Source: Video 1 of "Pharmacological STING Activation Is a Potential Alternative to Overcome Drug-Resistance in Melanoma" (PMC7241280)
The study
The authors work with cultured human melanoma cell lines carrying a BRAF mutation. They test what diABZI, a small-molecule agonist of the innate immune protein STING, does to the cells alone and together with the BRAF inhibitors dabrafenib or vemurafenib, and how the antioxidant regulator NRF2 is involved.

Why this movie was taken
It is the untreated condition in a set of six time-lapse movies; the others show cells given dabrafenib, vemurafenib, diABZI, or diABZI with either inhibitor. C32 cells were seeded at 20,000 per well in an 8-well chamber slide the day before and imaged on a CellVoyager CV1000 at 10X, every 20 min over 24 h. One field, a single greyscale panel; it appears to be transmitted light, with no fluorescent marker described. No clock, scale bar or label is visible in the first and last frames. The file has 122 frames, of which about 78 are distinct, so some are repeats.

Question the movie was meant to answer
How do C32 cells behave over a day without drug, in number, shape, division, movement and survival, as a reference for the treated cells?

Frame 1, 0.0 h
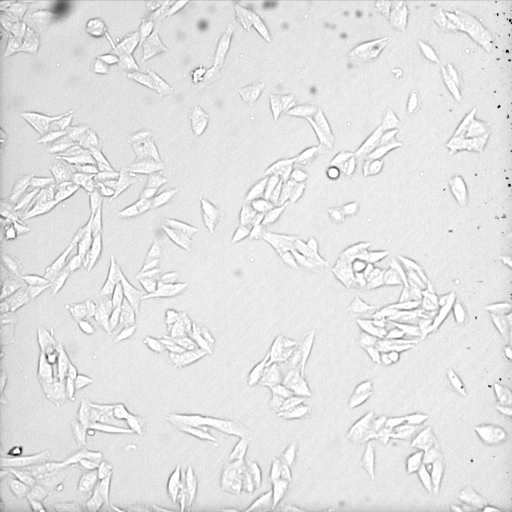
The C32 melanoma cells have attached, spread and gathered into loose islands a day after seeding, with bare substrate still available for growth and movement. Most are flattened spindles or polygons with tapered ends, a shape that requires integrin adhesions and a tensioned actin cytoskeleton, so most look healthy. Side-by-side packing within islands could reflect daughters staying together, cell-cell adhesion or clumped seeding; one frame cannot separate these.

In BRAF-mutant melanoma, the mutant kinase signals persistently through MEK and ERK, driving cyclin D expression and cell-cycle entry with little need for growth-factor input. Dabrafenib and vemurafenib block that drive. diABZI activates STING, which typically signals through TBK1 and IRF3 to interferon genes and can, in some cells, promote death. NRF2 induces antioxidant genes that buffer oxidative stress. None of these molecules is labelled here, so this untreated culture can report only their combined outcome: division, movement and survival.

A few cells are round and bright, as expected when a cell loosens its adhesions for mitosis, but also when it dies and detaches. A crumpled, irregular body at the tip of one elongated cell is probably a dying cell or its remains. Later frames must show whether the round cells yield paired daughters, respread or fragment.

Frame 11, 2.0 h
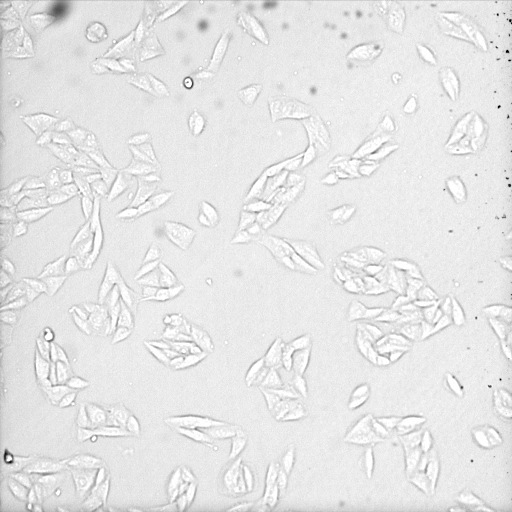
At least one C32 cell completes division, confirming that this untreated culture is proliferating. The round cell beside the upper-right island has split into two equal spheres by 0.2 h. Both flatten against the island between 1.0 and 1.6 h, as daughters do when cortical tension falls and integrin adhesions re-form. Two other cells, at the edges of lower-left islands, round briefly near 0.2 and 1.2 h and respread within about 40 min. No paired daughters appear, and the whole episode is shorter than the rounded phase of the resolved daughters, so these are more likely brief retractions than mitoses.

Not every round body is dividing. The one in the far-left island stays compact for two hours and shifts to the island's tip, probably a dead or loosely attached cell carried by its neighbours. The crumpled body becomes a smooth, dark-rimmed sphere without respreading, which favours death.

Elsewhere, cells change shape and repack while remaining largely in their islands. The upper-left rounded cell loses its long tether to a neighbour, so contacts are being remodelled with little dispersal so far.

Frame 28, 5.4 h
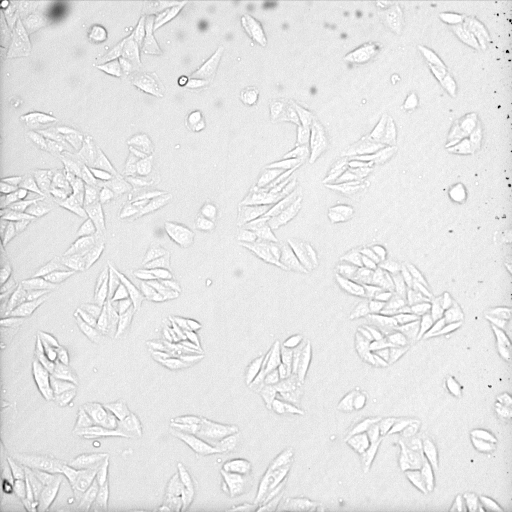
The C32 cells keep proliferating and exchanging neighbours. In a small left-centre island, one cell rounds near 3.2 h, a tight pair of spheres sits in its place at 3.6 to 4.2 h, and both have flattened by 4.8 h. This fits mitosis followed by respreading, with the daughters staying in the island.

Division is not the only source of clusters: two separate cells near the upper right meet between 4.2 and 4.8 h and form one chain, so contact between migrating cells also contributes. Near the bottom, a linking cell retracts and two groups separate, probably because rear tension exceeds contact adhesion.

The compact body at the far-left island's tip moves among its neighbours and remains unresolved. An isolated right-hand cell has been rounded since about 4.2 h and may be mitotic, but no daughters appear. The upper-left cell has stayed round for over five hours, too long for a typical mitosis, suggesting arrest or poor adhesion.

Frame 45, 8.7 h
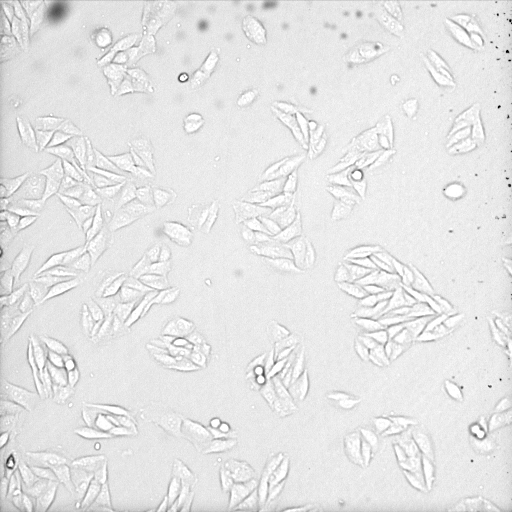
Division is now clearly widespread in the untreated C32 culture. Five cells, in the upper-left and left-centre islands, two lower-central islands and the lower-right group, each round up and then become two equal spheres within roughly half an hour, as expected when the spindle separates chromosomes and an actomyosin ring cleaves the cell. The first two pairs flatten back into their islands within about an hour, while the other three are still round at 8.7 h. The staggered timing suggests unsynchronised cycling, presumably sustained by BRAF–ERK signalling. A newly rounded cell in the right-centre island may be next.

Against that pace, the upper-left and right-hand cells and the far-left island's compact body stay round too long for normal mitosis. Arrest, poor adhesion or death remain possible, and I would now doubt that the right-hand cell is in ordinary mitosis.

Islands also grow by contact: two left-centre groups merge and a lone cell joins the right-centre island, while the lower-right arch breaks apart.

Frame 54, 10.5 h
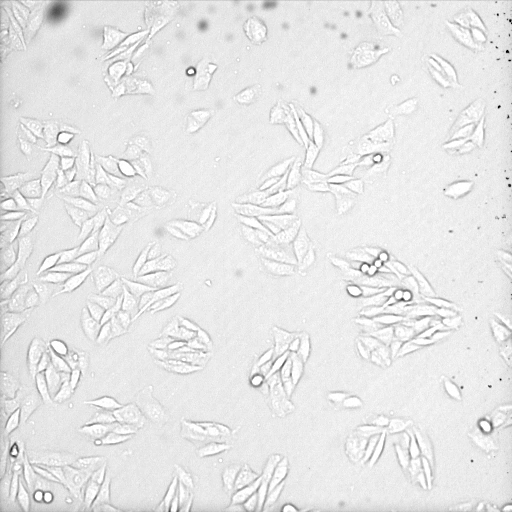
The C32 culture keeps dividing, now with a burst in the large right-hand island. Two neighbouring cells are round by 9.5 h; one has become two spheres by 10.3 h and the other by 10.5 h. A third rounds by 9.9 h and has divided by 10.5 h, as has a cell in the lower-left corner. Neighbours dividing this close together may be sisters that inherited similar cycle timing, though chance could do the same. Several newly rounded cells elsewhere may be entering mitosis.

Prolonged rounding is not always terminal: the right-hand cell lengthens into a spindle without dividing, and the upper-left cell appears to respread, so both probably rebuilt adhesions, weakening the case for death. Conversely, the right-centre cell I expected to divide becomes irregular, then a small compact body without daughters, possibly dying. The lower-right pair now looks like one round body; overlap or failed cytokinesis could explain it.

The right-centre group also joins the central island, extending growth by contact.

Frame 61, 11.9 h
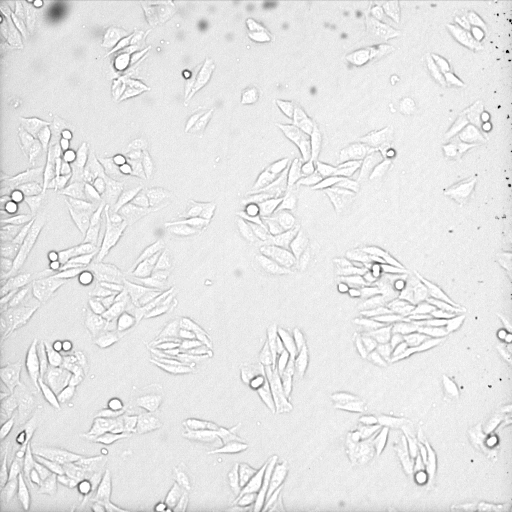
The C32 culture is dividing faster, and across the whole field. At least seven cells split in these 1.4 h: two in the upper-left island, one each in the left-centre, lower-left and large right-hand islands, and one each in the upper-right group and at the right margin. The upper-right cell stays a single sphere from 11.1 to 11.7 h, then is two by 11.9 h, a typical metaphase-to-cytokinesis course. Several large rounded cells are probably next. Two neighbours at the far left round together after 11.7 h; their size suggests two mothers rather than daughters.

Daughters re-adhere at different rates: the lower-left pair flattens by 11.1 h, whereas both upper-left pairs remain largely rounded 50 min after splitting.

The lower-right body repeatedly appears two-lobed, favouring overlapping daughters over failed cytokinesis, though they have been slow to spread. The right-hand cell flattens into a broad triangle, so it survived. The compact body in the right-centre group stays small and rounded, consistent with death.

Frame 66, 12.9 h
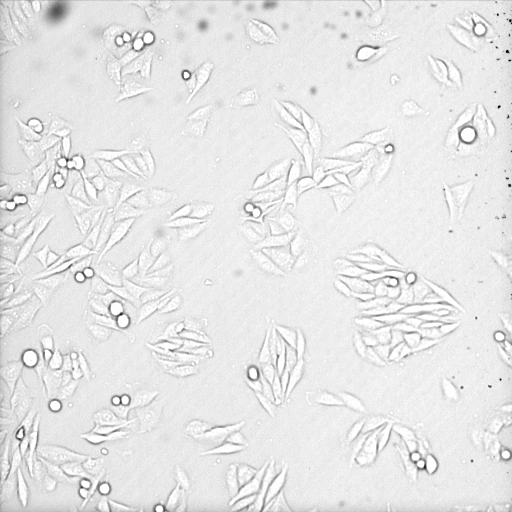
Mitosis stays frequent in the untreated C32 culture: at least eight cells divide this hour, and most were already rounded. The central-island cell, the lower-right arch cell and a bottom-left cell are each two spheres by 12.1 h, and a lower-left island cell follows by 12.5 h. The left-centre cell stays single through 12.5 h and has split by 12.9 h. Two upper-left neighbours divide in succession, leaving four small spheres. At the far left, at least one of the two large rounded cells has divided, supporting the view that they were mothers.

New large round cells at the upper right and lower left are probably next in mitosis, so entry has not stopped. Several earlier daughters flatten into their islands, but some in the large right-hand island remain round over two hours after splitting, perhaps because crowding limits access to substrate. The compact body in the right-centre group still does not respread, consistent with death, which remains rare beside division.

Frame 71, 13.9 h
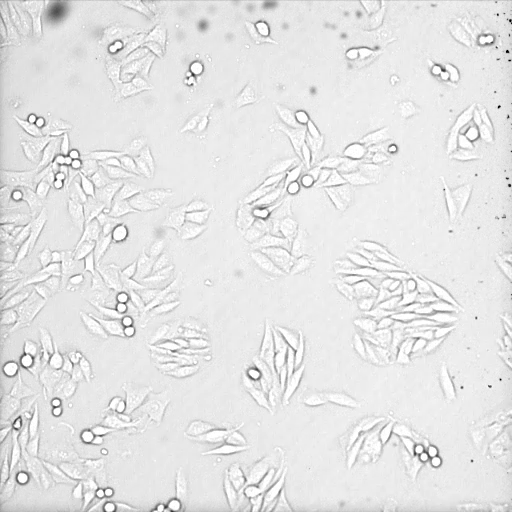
The C32 culture keeps up its mitotic burst: at least ten cells divide this hour. Three large round cells, at the top, right and lower left, have split by 13.1 h, and their daughters begin flattening at uneven rates. The two large touching left-centre spheres each divide by 13.5 h, so they were two mothers. A lower-left cell stays round through 13.7 h and divides by 13.9 h, as does the arch's remaining round cell. That hold fits the spindle checkpoint, which delays anaphase until chromosomes attach.

More cells round up in the central island and left-hand groups, so entry continues. Lingering round cells in the large right-hand island finally flatten, showing that crowding, if involved, only delayed adhesion.

Beside an upper-left spindle, the body that was crumpled at 0 h and has since stayed small, dark-rimmed and unspread loses its smooth outline and becomes lobed and fragmented. This is probably the late breakdown of a cell that died at or before the start, rather than a new death. Its living neighbour rounds by 13.9 h, perhaps for mitosis. Death remains far rarer than division.

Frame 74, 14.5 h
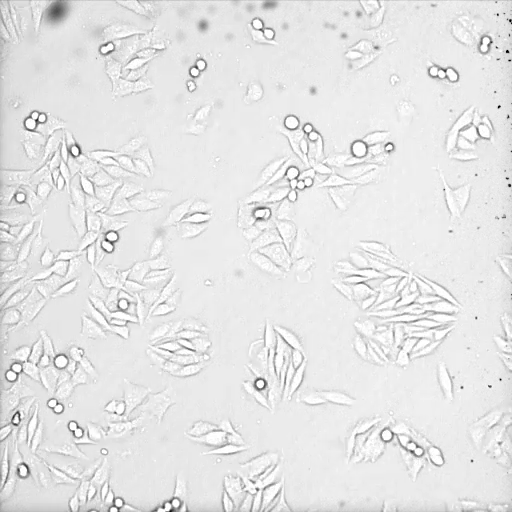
The untreated C32 cells remain in their mitotic burst, with at least seven dividing in about half an hour. The topmost round cell, a lower-left cell, one in the central island's upper branch and both large round cells at that island's core are paired spheres by 14.3 h. The large left-centre cell and the upper-left cell beside the fragmented body follow by 14.5 h. That last division confirms the mitosis I suspected: the remains of a cell probably dead since the start did not stop its neighbour from dividing.

Mitotic exit is also quick: three of the four left-centre spheres and most of the upper-left foursome have flattened by 14.5 h, presumably as cortical tension drops and adhesions reassemble. Spindle-shaped or polygonal neighbours are meanwhile rounding in the central island, far-left group and lower-right arch, so entry continues.

A bottom-left round cell becomes irregular and dark-rimmed without clear daughters, so early cleavage or death both remain possible.

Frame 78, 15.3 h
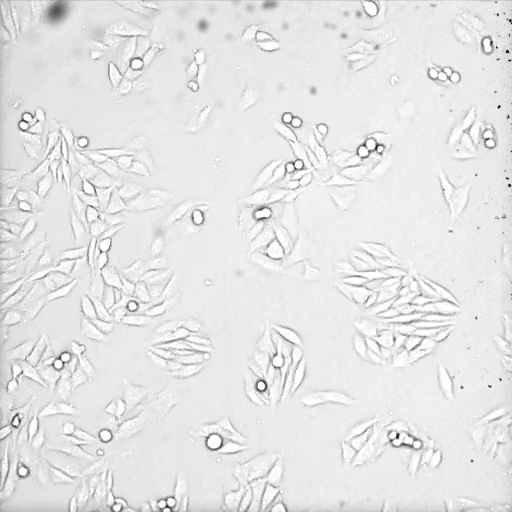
The untreated C32 cells stay in their mitotic burst, and the cells that were round at 14.5 h now work through anaphase and cytokinesis. At least seven divide. The large cell on the central island's right arm, a lower-left cell and one in the upper-right chain are paired spheres by 14.9 h. The cell at the tip of the upper branch first elongates, as expected when the anaphase spindle lengthens, and is two by 15.3 h, along with a core cell, an upper-left cell and one in the right-hand group.

Entry continues: a spindle in the small left-centre island is fully round by 14.9 h and elongating by 15.3 h, so it is probably entering anaphase. Others round in the upper-left and lower-central islands.

Earlier daughters, including the topmost pair and the pair beside the fragmented body, have flattened, so those remains did not stop their neighbour's progeny from re-adhering. Not all daughters manage this: the dark-rimmed doublet below the central island's core appears to be the pair born there by 12.1 h, still unspread after three hours, and one lower-central pair has been round since 8.1 h. The bottom-left cell is still round with no clear daughters, so stacked daughters, arrest and death all remain possible.

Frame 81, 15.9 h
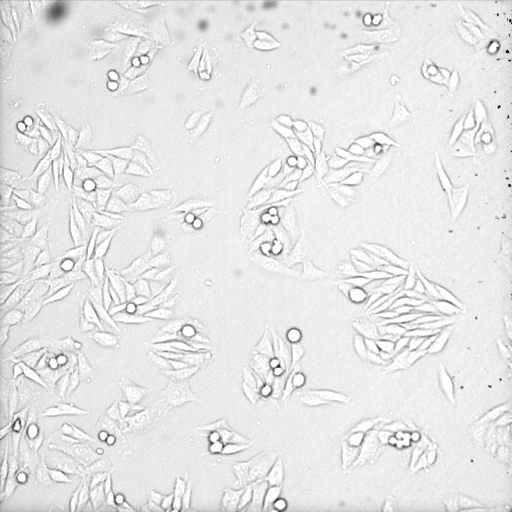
The untreated C32 cells keep both ends of mitosis running: at least eight divide in this half hour while flattened neighbours round up. The elongating left-centre cell is two by 15.5 h, confirming anaphase. By 15.9 h, the topmost cell, a lower-left cell and the large cell of the small bottom-centre group have also split. An upper-left spindle rounds by 15.5 h and is two spheres by 15.9 h, so mitotic rounding to cleavage can take under 40 min.

The large cell below the central core divides into two lobed halves, probably because its cortex blebs during cytokinesis. Above it, the pair born by 12.1 h remains round, and a third sphere appears with it at 15.5 h. A neighbour that has rounded or divided against the pair is the likelier source, because daughters only three hours old should not be ready to divide again.

The central island's right-arm pair flattens rapidly after 15.7 h, but the small body beside it stays compact, consistent with death. New rounding in the oval, lower-central and large right-hand islands suggests that entry continues.

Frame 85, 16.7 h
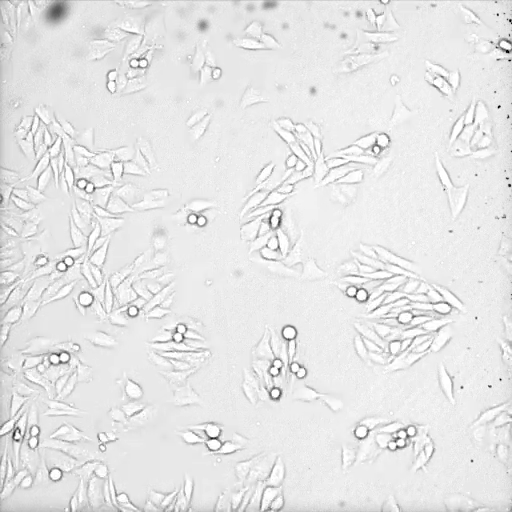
The untreated C32 cells stay in their mitotic burst, with at least six dividing in 0.8 h. One each in the upper-left and oval islands, at the left edge of the large right-hand island, on the right of the lower-central island and at the lower left are paired spheres by 16.3 h. A left-hand cell stays single at 16.3 h and has split by 16.7 h.

Mitotic exit keeps pace: the topmost, far upper-left and one lower-left pair flatten by 16.7 h. The lobed halves below the central core become smooth and start to spread, supporting transient blebbing during cytokinesis rather than death. The bottom-left cell that had been round since 13.9 h also flattens by 16.7 h, so it was alive, whether as one cell or as stacked daughters.

Flattened cells keep rounding, including two within the large right-hand island and one on the central right arm, beside the probable dead body. The large sphere atop the lower-central island remains undivided, perhaps in a long metaphase. The core's three-sphere cluster becomes overlapping and dark-rimmed, so its outcome is unresolved. A dark teardrop-shaped body in the bottom-left group has kept its compact form since 0 h and is probably dead.

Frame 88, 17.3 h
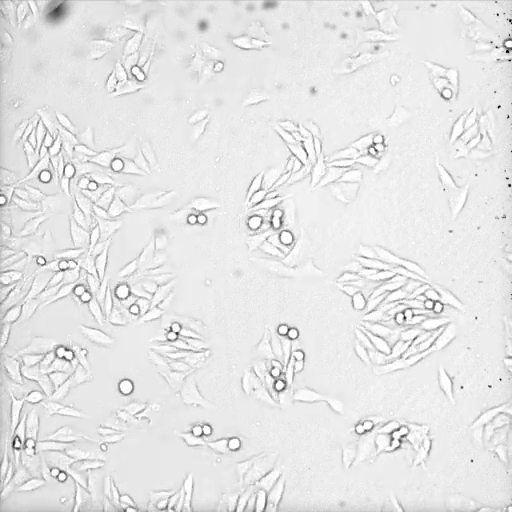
The untreated C32 cells sustain their mitotic burst, with at least eight dividing. The large cell atop the lower-central island finally splits by 16.9 h, so its long round phase was mitotic, probably extended before anaphase. The central right-arm cell, a lower-left cell, the arch cell and one in the bottom-centre group also split by then, and a left-hand cell is cleaving. Both round cells in the large right-hand island follow by 17.3 h. The bottom-centre mother had rounded beside the pair born there by 15.9 h, and those first daughters are now flattening.

Entry keeps pace: three upper-left cells and two at the central core are newly round, and a pear-shaped lower-left cell becomes a full sphere as its attachments retract.

The left-centre daughters, split by 15.5 h, remain round despite open substrate around them, so crowding cannot alone explain slow respreading. The core pair, born by 12.1 h, has still not spread after five hours. The teardrop-shaped bottom-left body keeps its compact form, probably dead.

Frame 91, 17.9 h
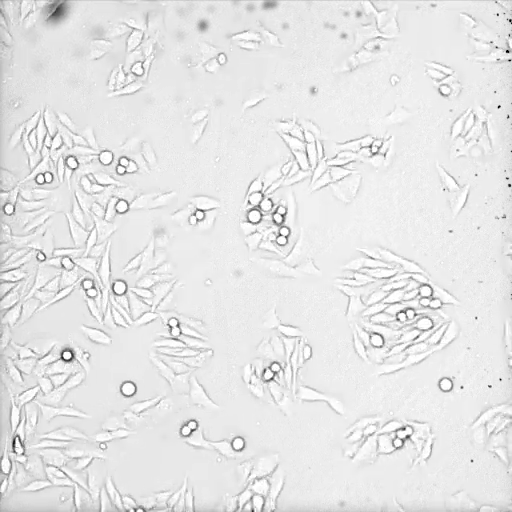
The untreated C32 cells continue cycling; this interval shows more mitotic entry and exit than cleavage, with at least three divisions. One upper-left cell and one at the central core are paired spheres by 17.7 h, and a second upper-left cell follows by 17.9 h. Two further core spheres, newly side by side at 17.7 h, could be daughters or two mothers.

Entry is quick: the isolated right-hand spindle is a full sphere by 17.7 h, showing that rounding does not require neighbours. Others round in the large right-hand and upper-left islands. Daughters atop the lower-central island flatten by 17.9 h, about an hour after splitting, and the arch and bottom-left pairs also re-adhere.

A lower-left pair now looks like one dark-rimmed sphere, probably stacked daughters, although failed cytokinesis is possible. The large lone lower-left sphere remains undivided, but it has been fully round for only about 0.6 h, well within the range of an ordinary mitosis here. The teardrop-shaped bottom-left body still does not respread, consistent with death.

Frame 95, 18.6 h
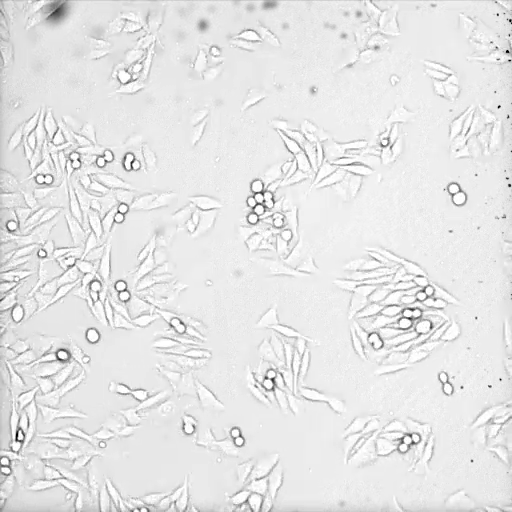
The untreated C32 cells complete a cluster of cleavages, with at least ten dividing. The lone lower-left sphere, the isolated right-hand cell, a bottom-centre cell and two left-hand cells are all paired by 18.2 h, and two upper-left cells and one at the left margin have split by 18.6 h. The lower-left daughters already elongate by then while still linked, probably by a midbody, so their mother was in an ordinary mitosis of about an hour, not arrested.

At the central core, the two side-by-side spheres I left open were two mothers: they and a third sphere beside them yield about six daughters, and another neighbour rounds.

Entry continues. Two touching right-hand spindles round together by 18.2 h, perhaps sisters with matched cycles. After a day of staggered division, this wave hints at partial synchrony, possibly from seeding.

The slow left-centre daughters finally flatten, so they were viable. The dark-rimmed lower-left body stays compact, keeping stacked daughters or failed cytokinesis open.

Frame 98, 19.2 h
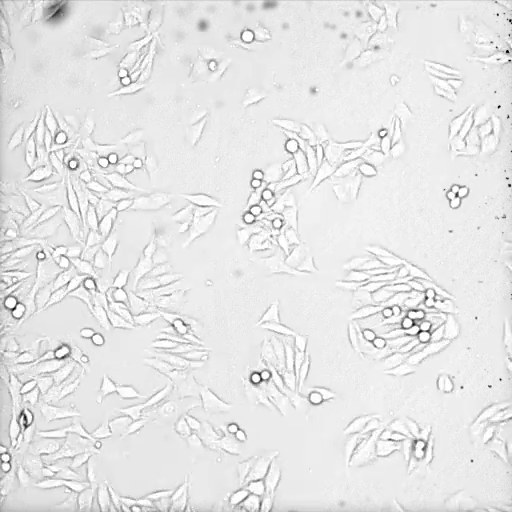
The untreated C32 cells remain in their mitotic wave, with at least seven dividing. The two touching right-hand cells that rounded together are four spheres by 19.0 h, which strengthens the case for matched cycles, though their sister relationship was never seen. A lone round cell between the left-hand islands and a large cell in the large right-hand island also split by then. Two large spheres stand side by side at the left margin at 19.0 h; one cleaves by 19.2 h, so these were two mothers. One more cell in the large right-hand island rounds and divides by 19.2 h, as does the uppermost core cell.

Entry continues: the topmost cell and one in the central island's upper branch are spheres by 19.0 h, and the lower-central island's tail cell retracts and rounds by 19.2 h.

Exit matches it, as several left-hand pairs and the isolated lower-right pair flatten within about an hour, so re-adhesion needs no neighbours. The dark-rimmed lower-left body becomes two-lobed, favouring stacked daughters over failed cytokinesis. In the bottom-left group, a living cell now swells against the dark teardrop-shaped body, which itself stays compact and is probably dead.

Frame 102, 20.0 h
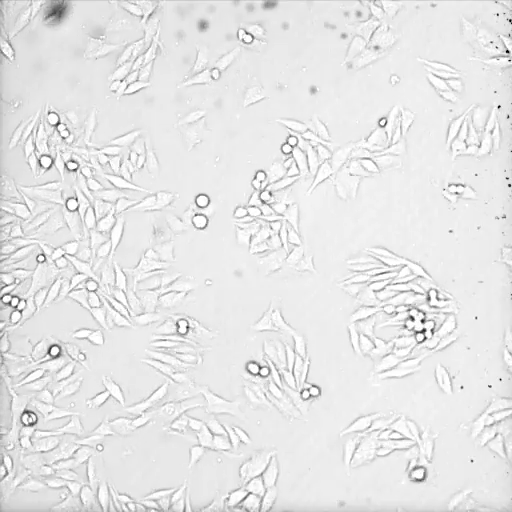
The untreated C32 cells stay in their mitotic wave, with at least five dividing. The topmost cell, the central island's upper-branch cell, one upper-left cell and the second mother at the left margin are paired by 19.6 h. The lower-central tail cell holds as a single sphere through 19.8 h, then is two by 20.0 h, so anaphase and cleavage are quick after a longer metaphase-like hold. A sphere in the large right-hand cluster probably also splits by then.

Entry continues: two neighbours in the small left-centre island round in succession and stand as large spheres, as do three upper-left cells. In the bottom-left group, a cell rounds into a large sphere by 19.6 h with the old dark body lying inside its outline, so it has probably engulfed the remains or holds them beneath it.

Several pairs flatten, including the bottom-centre pair; two of the four right-hand daughters have spread by 20.0 h, so daughters of near-synchronous divisions can re-adhere unevenly. The two-lobed arch body compacts and shifts to the island's outer edge, suggesting weak adhesion, with detachment possible. The dark-rimmed lower-left body alternates between one and two outlines, which fits overlapping daughters better than a single fused cell.

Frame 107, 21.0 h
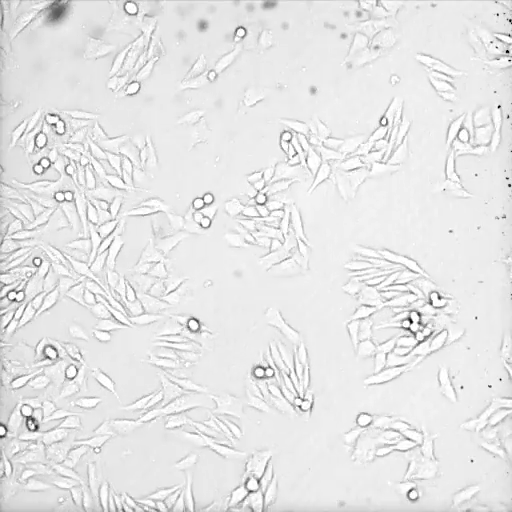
The untreated C32 cells remain in their mitotic wave, with at least four dividing. The two large left-centre neighbours cleave within about 20 min of each other and stand as four spheres by 20.6 h, again fitting matched cycles. Two upper-left cells, round at 20.0 h, are also paired by 20.6 h.

Entry continues late: by 21.0 h, new round cells stand at the top edge, in the upper-left, upper-right and lower-left groups, on the arch and in the bottom-centre group.

The last two right-hand daughters flatten by about 20.4 h, and the cells there later reach the upper-right group, so spreading and contact extend islands. Two of the left-margin spheres also re-adhere. The arch body resolves into two lobes, then a small sphere beside a flattening neighbour, so I would now doubt complete detachment.

In the bottom-left group, the rounded cell that enclosed the old dark body cleaves by 20.2 to 20.6 h. One daughter is a clean, smooth sphere and the other lies over or around the dark body, so this looks like a living cell dividing with inherited remains, not a daughter dying. Whether the remains are truly inside needs an optical section.

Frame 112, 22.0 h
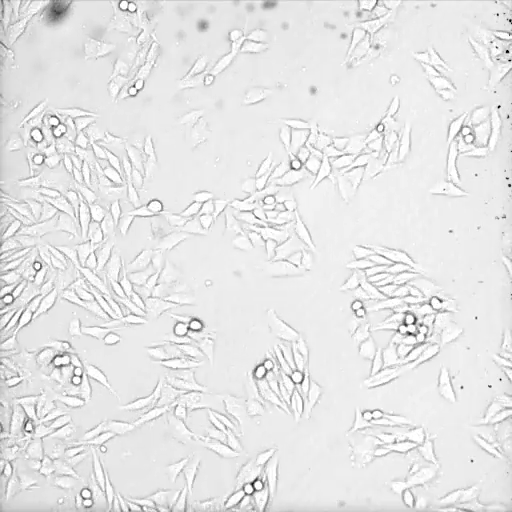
The untreated C32 cells stay in their mitotic wave into the last hours, with at least eight dividing. The arch's round cell is paired by 21.4 h. The top-edge cell, the one below it, the bottom-centre cell, one lower-left cell and the cell in the upper-right group follow by 21.6 h. A cell on the large right-hand island's edge and one near the bottom-left corner are round by 21.6 h and paired by 22.0 h.

Entry continues: new spheres stand at the left-centre group and in the lower-central island. In the oval island, a new large sphere rounds beside the pair born there by 16.3 h, whose daughters are still unspread and overlapping. A dark-rimmed doublet at the lower left, born by 14.9 h, likewise lengthens and shows two lobes as its daughters shift over each other. Some daughters therefore remain rounded on their islands for five to seven hours, perhaps perched on neighbours with no free substrate.

The four left-centre daughters flatten by about 21.6 h, then bridge the left-hand and central islands, so division and spreading together connect the culture. The arch's small sphere lengthens, favouring survival. In the bottom-left group both daughters flatten, and the old dark body remains unchanged between them, still probably dead.

